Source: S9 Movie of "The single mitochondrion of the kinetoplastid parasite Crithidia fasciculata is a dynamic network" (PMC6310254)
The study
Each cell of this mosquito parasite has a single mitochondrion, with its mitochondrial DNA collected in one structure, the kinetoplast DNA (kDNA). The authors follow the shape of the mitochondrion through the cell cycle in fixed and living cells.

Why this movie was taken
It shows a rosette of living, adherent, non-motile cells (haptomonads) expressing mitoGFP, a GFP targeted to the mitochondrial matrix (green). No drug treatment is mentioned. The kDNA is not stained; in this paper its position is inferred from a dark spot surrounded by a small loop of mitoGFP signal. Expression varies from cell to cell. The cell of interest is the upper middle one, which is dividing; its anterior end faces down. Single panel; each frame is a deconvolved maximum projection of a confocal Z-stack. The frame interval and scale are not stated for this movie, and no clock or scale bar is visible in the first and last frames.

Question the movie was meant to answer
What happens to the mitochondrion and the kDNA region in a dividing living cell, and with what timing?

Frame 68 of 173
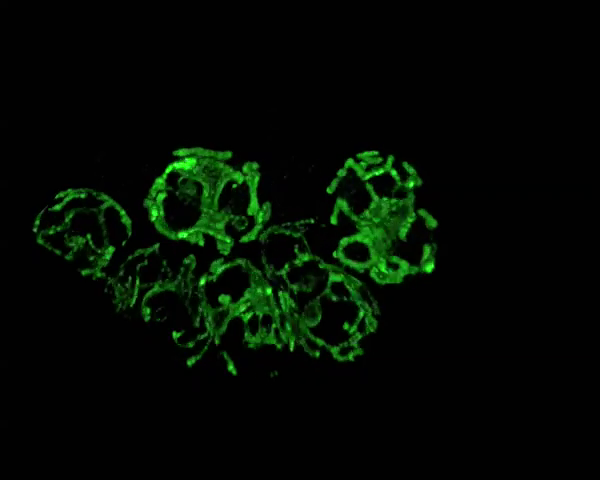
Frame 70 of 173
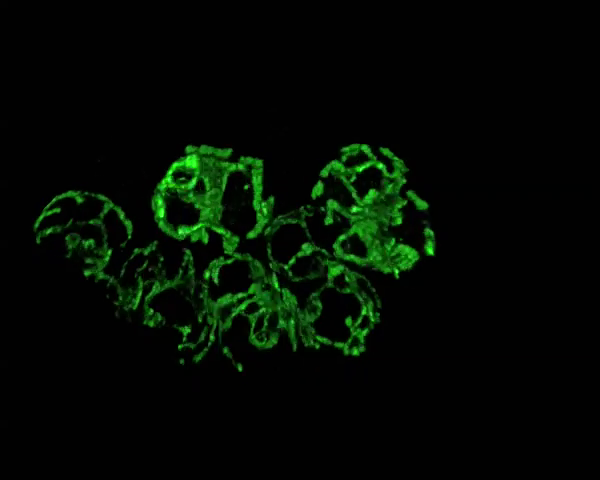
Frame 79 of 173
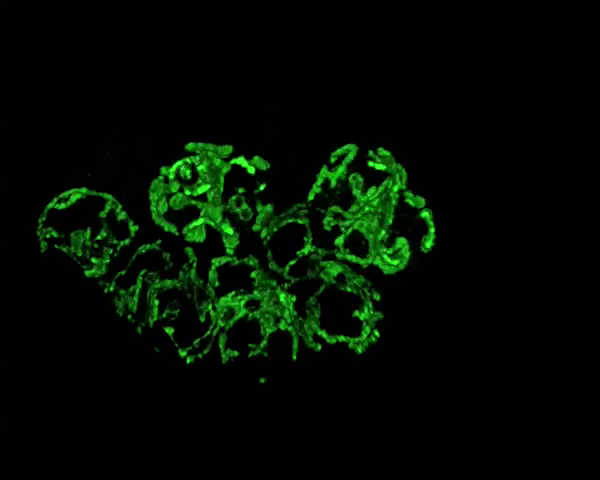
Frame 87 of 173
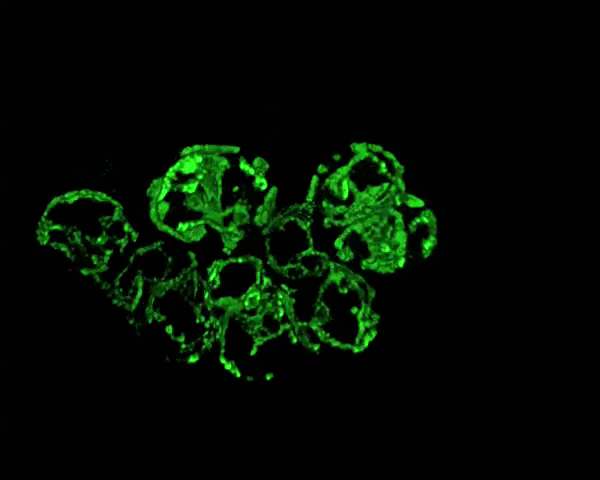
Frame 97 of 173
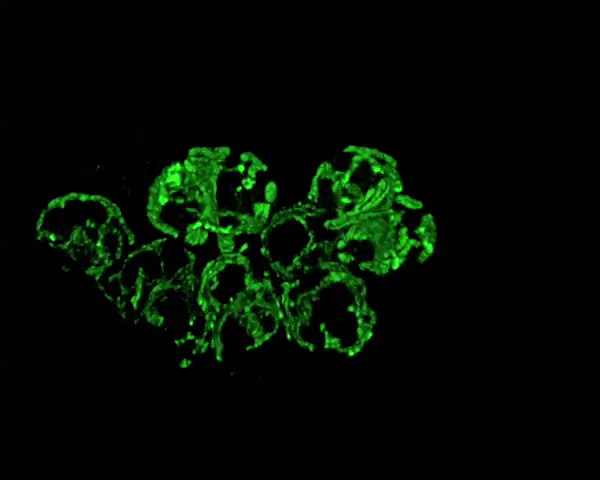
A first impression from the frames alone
A long-lived mitochondrial piece appears detached for much of the movie. Frames: a rod or crescent lies apart from this lobe at 68-94, stays at about the same place, approaches or rejoins through side branches around 97-116 and through long arms at 133 and 157, then is apart again at 163-173. It stays bright throughout. Established: these cells normally have one mitochondrion with one kDNA. Inference: a kDNA-free compartment may persist for tens of frames and be recovered by fusion, so 'single mitochondrion' may be a time average during division.

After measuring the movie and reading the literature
Mitochondrial piece seems cut off, perhaps still linked
In one of the cells in this movie, a bright piece of the parasite's single mitochondrion repeatedly looks separate from the rest for about 8 to 19 frames at a time, but a flattened image cannot show whether it is truly cut off or still joined by a link that is too thin or outside the imaged depth.

Kinetoplastid parasites carry one mitochondrion per cell. The first reader saw, in the right-hand two-lobed cell of S9, a bright rod lying apart from one lobe, and suggested a compartment without mitochondrial DNA that persists and is recovered by fusion. The tests that would decide this (depth data, bleaching, volume EM) cannot be run on this projection, so continuity remains untested. Everything below concerns one piece in one cell.

What is seen. Up to frame 67 the rod joins the body at intensities of 80-96. At 70-77 the path between them falls to 2-8, near background. Gaps recur at 100-102, 120-124, most of 137-155, and 158-173. In between, the piece joins and parts, sometimes frame by frame, and it is clearly joined at 97-99, 125-127 and 156. The longest spells are 11-19 frames depending on threshold. It is not cut by the field edge. A jump of 19 pixels at 69-70 leaves its identity uncertain.

What it may mean. I lean, at about 50%, to a link that is outside the displayed depth or too thin to show. S8, made from incomplete stacks, shows pieces that part and rejoin in 16 of 74 frames. In 70-77 the rod's projected signal rises 2.4-fold while the cell rises 1.16-fold and a neighbouring rod stays flat. The gap also opens and closes between single frames.

Several measurements go against this. S7 also had slices removed but shows separation in 0 of 166 frames. Separations in S9 last longer than in S8 (up to 11-19 against 3 frames). The hollow look shared with S8 is not diagnostic, because S2 is as hollow. Signal rose in only one of three long spells; it fell in 137-147 and had no trend in 163-173, and tilt or saturation could explain the rise. The S9 caption mentions no removed slices. True transient fission and fusion therefore stays open at about 35%.

The source paper counts fission and fusion (Fig 4B), describes them in haptomonads (Fig 5), and remarks that a separated portion might lack mitochondrial DNA. It uses S9 only for kDNA division and does not mention this piece. T. brucei work reports that one network re-forms after induced vesiculation and proposes re-fusion at division. My searches found no report of a spontaneous, timed, fully detached piece; they covered only openly licensed titles and abstracts. "Single mitochondrion as a time average" goes beyond one cell in projection. If the separation is real, it extends known fission and fusion.

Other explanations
Real fission followed by fusion (about 35%). For: dark gaps across several successive frames, low bottleneck without a trend in signal in 163-173, side arms that rejoin (mostly 103-119, 125-136, and 156); the paper counts fission and fusion. Against: no depth or exchange test; signal rise in 70-77; single-frame flips.
Stressed or degenerating cell with a fragmenting mitochondrion (about 10%). For: both bright cells look thick and broken around 70-110. Against: thin regular tubules return in the upper lobe later.
Piece belongs to another cell (about 5%). Against: attached at 80-96 in frames 56-67 and again later, follows the lobe outline; no membrane marker.
Tilting rod: not a separate cause; it could explain the length change at constant width under either main reading. Not testable.
Field-edge crop or repeated frames: rejected.

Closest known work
Nearest: PMC6310254 (source, opened). Same organism and movie; fission and fusion counted. Left as new if real: a whole piece, rather than one tubule end, separate for a measured number of frames, in 1 cell.
PMC5118809 (opened at passages; T. brucei bloodstream mitochondrial growth). Same: says a mitochondrion vesiculated by human Bax re-forms one network, and proposes a division route in which a fragmented organelle re-fuses. Differs: inferred from non-live images or induced vesiculation; says fission-fusion dynamics had not been demonstrated in trypanosomes.
PMC13142502 (opened at passages; C. fasciculata dynamin-like protein, 2026 preprint): passages read are on glycosomes, no detached pieces.
PMC11520290 (opened at one passage; Crithidia adhesion): nothing relevant in it.

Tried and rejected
Field-edge cropping and duplicated frames as causes: rejected. A single fixed threshold: replaced by the bottleneck, because isolated frames run from 26 to 73 with threshold. Hollow fraction as a sign of removed slices: not diagnostic, since S2 scores as high as S8. Constancy of content as a test of closure: inconclusive (rise, fall, no trend in 3 spells; tilt and saturation). S3 and S6 as negative controls: everything merges into one component, so their zero does not count. S2: blurred, and its extra components are not interpretable.

